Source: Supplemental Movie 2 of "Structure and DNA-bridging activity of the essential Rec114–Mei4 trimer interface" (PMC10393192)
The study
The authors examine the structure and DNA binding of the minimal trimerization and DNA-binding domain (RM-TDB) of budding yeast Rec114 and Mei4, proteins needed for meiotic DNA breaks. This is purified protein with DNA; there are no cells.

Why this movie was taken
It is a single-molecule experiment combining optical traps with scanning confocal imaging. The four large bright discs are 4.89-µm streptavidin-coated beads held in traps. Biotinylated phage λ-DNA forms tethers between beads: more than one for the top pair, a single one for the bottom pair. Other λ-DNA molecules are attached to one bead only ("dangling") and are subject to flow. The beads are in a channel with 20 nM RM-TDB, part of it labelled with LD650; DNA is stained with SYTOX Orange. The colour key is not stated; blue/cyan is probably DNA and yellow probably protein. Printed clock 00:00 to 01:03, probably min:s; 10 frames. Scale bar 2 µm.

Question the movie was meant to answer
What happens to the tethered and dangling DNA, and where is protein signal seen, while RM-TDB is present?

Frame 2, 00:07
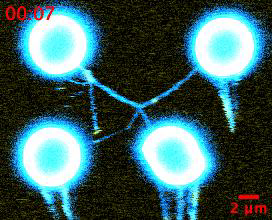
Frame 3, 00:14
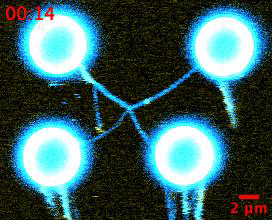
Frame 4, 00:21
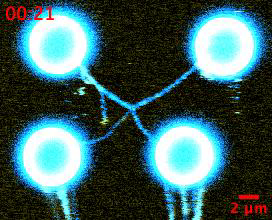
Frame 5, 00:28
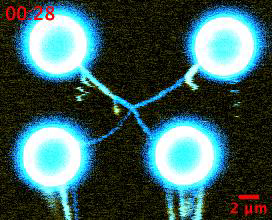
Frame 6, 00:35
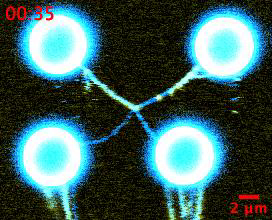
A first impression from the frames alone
Zipping speeds up as the free tail gets shorter. Frames: the fork advances about 0.4, 1.0, 1.4 and 2.3 µm in successive 7-s intervals, while the loose tail shrinks from about 5 µm to nothing. Known: flow drag on a tethered strand falls with its length. Inference: RM-TDB bridging may be a zipper working against drag, so each new bridge lowers the load on the next. One event would then trace a speed-load curve and give a stall force for bridging, which endpoint binding assays cannot do. The last step is longer than the visible tail, so it may include a different process, such as DNA paying out of the tip spot or the tether coating itself.

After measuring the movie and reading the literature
One DNA zip accelerates; cause not shown
In one recorded event a loose DNA strand zips onto a stretched DNA faster and faster, but one event cannot tell whether shrinking flow drag, a growing protein coat or elapsed time is the cause, and the few other fronts and retracting tips available give mixed results.

The test that would decide this, changing tail drag independently of coat length and time, cannot be run: there is one clean event, no calibrated flow, and one frame per 7 s. What follows is a measurement of that event, not a mechanism.

What is seen: a loose DNA hanging from the top-left bead is zipped onto the multi-DNA tether in frames 2-6. The fork advances 0.54, 1.05, 1.53 and 2.47 µm in successive intervals, close to the first reader's values. Bead drift is negligible. The rise is only marginally beyond constant speed in the three intervals with a visible fork; the last step makes it strong, yet it exceeds the visible tail by 1.07 µm and the fork is not seen in frame 6. The protein front also speeds up overall, but its intermediate steps change with threshold.

What is untested: why. Zipped length and tail length roughly add to a constant, so coat length, tail length and time fit the four speeds about equally (R2 0.996, 0.983, 0.972). Cooperative growth, protein arrival, slack take-up and falling drag all remain. No stall is seen, so no stall force follows.

Other evidence is mixed. Against drag: the step between frames 1 and 2, with the longest tail, is at least 0.6 µm, not the slowest, though traps were still moving; and in Movie 5 tip speed is unrelated to tail length as it falls from 5.4 to 3.5 µm. Compatible with drag: by eye, tips in Fig S12G retract faster late. Against simple coat-length growth: the right-hand front rises once and then holds near 2.1 µm per interval, and Movie 1 fronts slow down. No second dangling-strand fork exists in the four other movies.

The paper shows this very event in Fig 5C, reports bundling against flow in five of eight trials, and infers that binding and alignment reinforce each other. I found no fork speed there. SYCP3 bridging of flow-extended DNA and sub-pN pulling by ComEA are the nearest other results. What is left as new is small: the step sizes of one accelerating zip. My best reading is cooperative coat growth plus slack take-up, with load possible but unproven. Sub-second kymographs at several calibrated flow speeds over many events would decide.

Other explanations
1. First reader's zipper against drag: about 20%.
For: R2 0.983 with tail length; paper says binding works against flow. In Fig S12G, by my eye, one tip moves about 0.7 µm in 5.2 s, then 1.3 µm in 10.4 s, then is gone in 5.2 s; a neighbour also retracts faster later. Movie 1 fronts slowing toward separated anchors could reflect rising load (inference).
Against: frame 1→2 step with the longest tail is not the slowest; Movie 5 steps 0.12, 0.12, 0.18, 0.19, 0.37, 0.17, 0.22, 0.20, 0.15, 0.18, 0.13 µm per 6 s while the tail falls 5.4 to 3.5 µm (Spearman p=0.63). Drag is uncalibrated and no stall is seen, so no stall force follows.

2. Tip condensate reels in the tail: about 10%, perhaps a contributor.
For: tip red sum rises 2741 to 5166; tail loss exceeds fork gain by 0.49 and 0.40 µm in two intervals.
Against: a shorter tail is less stretched by flow, giving the same deficit; the excess is 0.04 in the first interval.

3. Falling flow: about 5%.
For: bow largest in frame 3.
Against: no clean trend, bottom-bead strands stay extended.

4. Artefact of scanning, drift or fork picking: about 5%. Scan timing adds about 1 s over 28 s (inference); without the last step the constant-speed rejection is marginal.

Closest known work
Nearest: PMC10393192 (source, opened): the same event, bundling against flow, cooperativity inferred. Left as new: only the fork's step sizes and their increase in this one event.
PMC9882322 (its preprint, passages opened): same wording.
PMC5348128 (SYCP3, passages opened): transverse flow gives large bridged regions between parallel flow-extended λ DNAs; different protein, no fork speed against tail length in what I read.
PMC13168374 (ComEA, passages opened): bridging oligomers generate about 0.11 pN; no fork under flow in what I read.
PMC4231757 (Hha/H-NS and DNA tension) and PMC5681504 (H-NS bridge strength): search abstracts only, not opened.

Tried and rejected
Bead drift as cause: rejected. Tether bow as flow gauge: too noisy. Tail against single-tether brightness, to tell a looped from a single strand: inconclusive. Coat front as an independent confirmation: only partly, as it depends on threshold. My first statement that the right front does not accelerate was too strong: it rises once, then holds. Movie 1 as a tail-free control: fronts close early then slow, but anchor geometry differs, so it does not isolate load. The sudden loss of the right bundle from its place between frames 3 and 4 is dropped as evidence against drag: it may be rearrangement rather than zipping. Movie 5 frames 1, 2 and 15 were left out of the speed series; frames 1 and 15 have no usable tip.

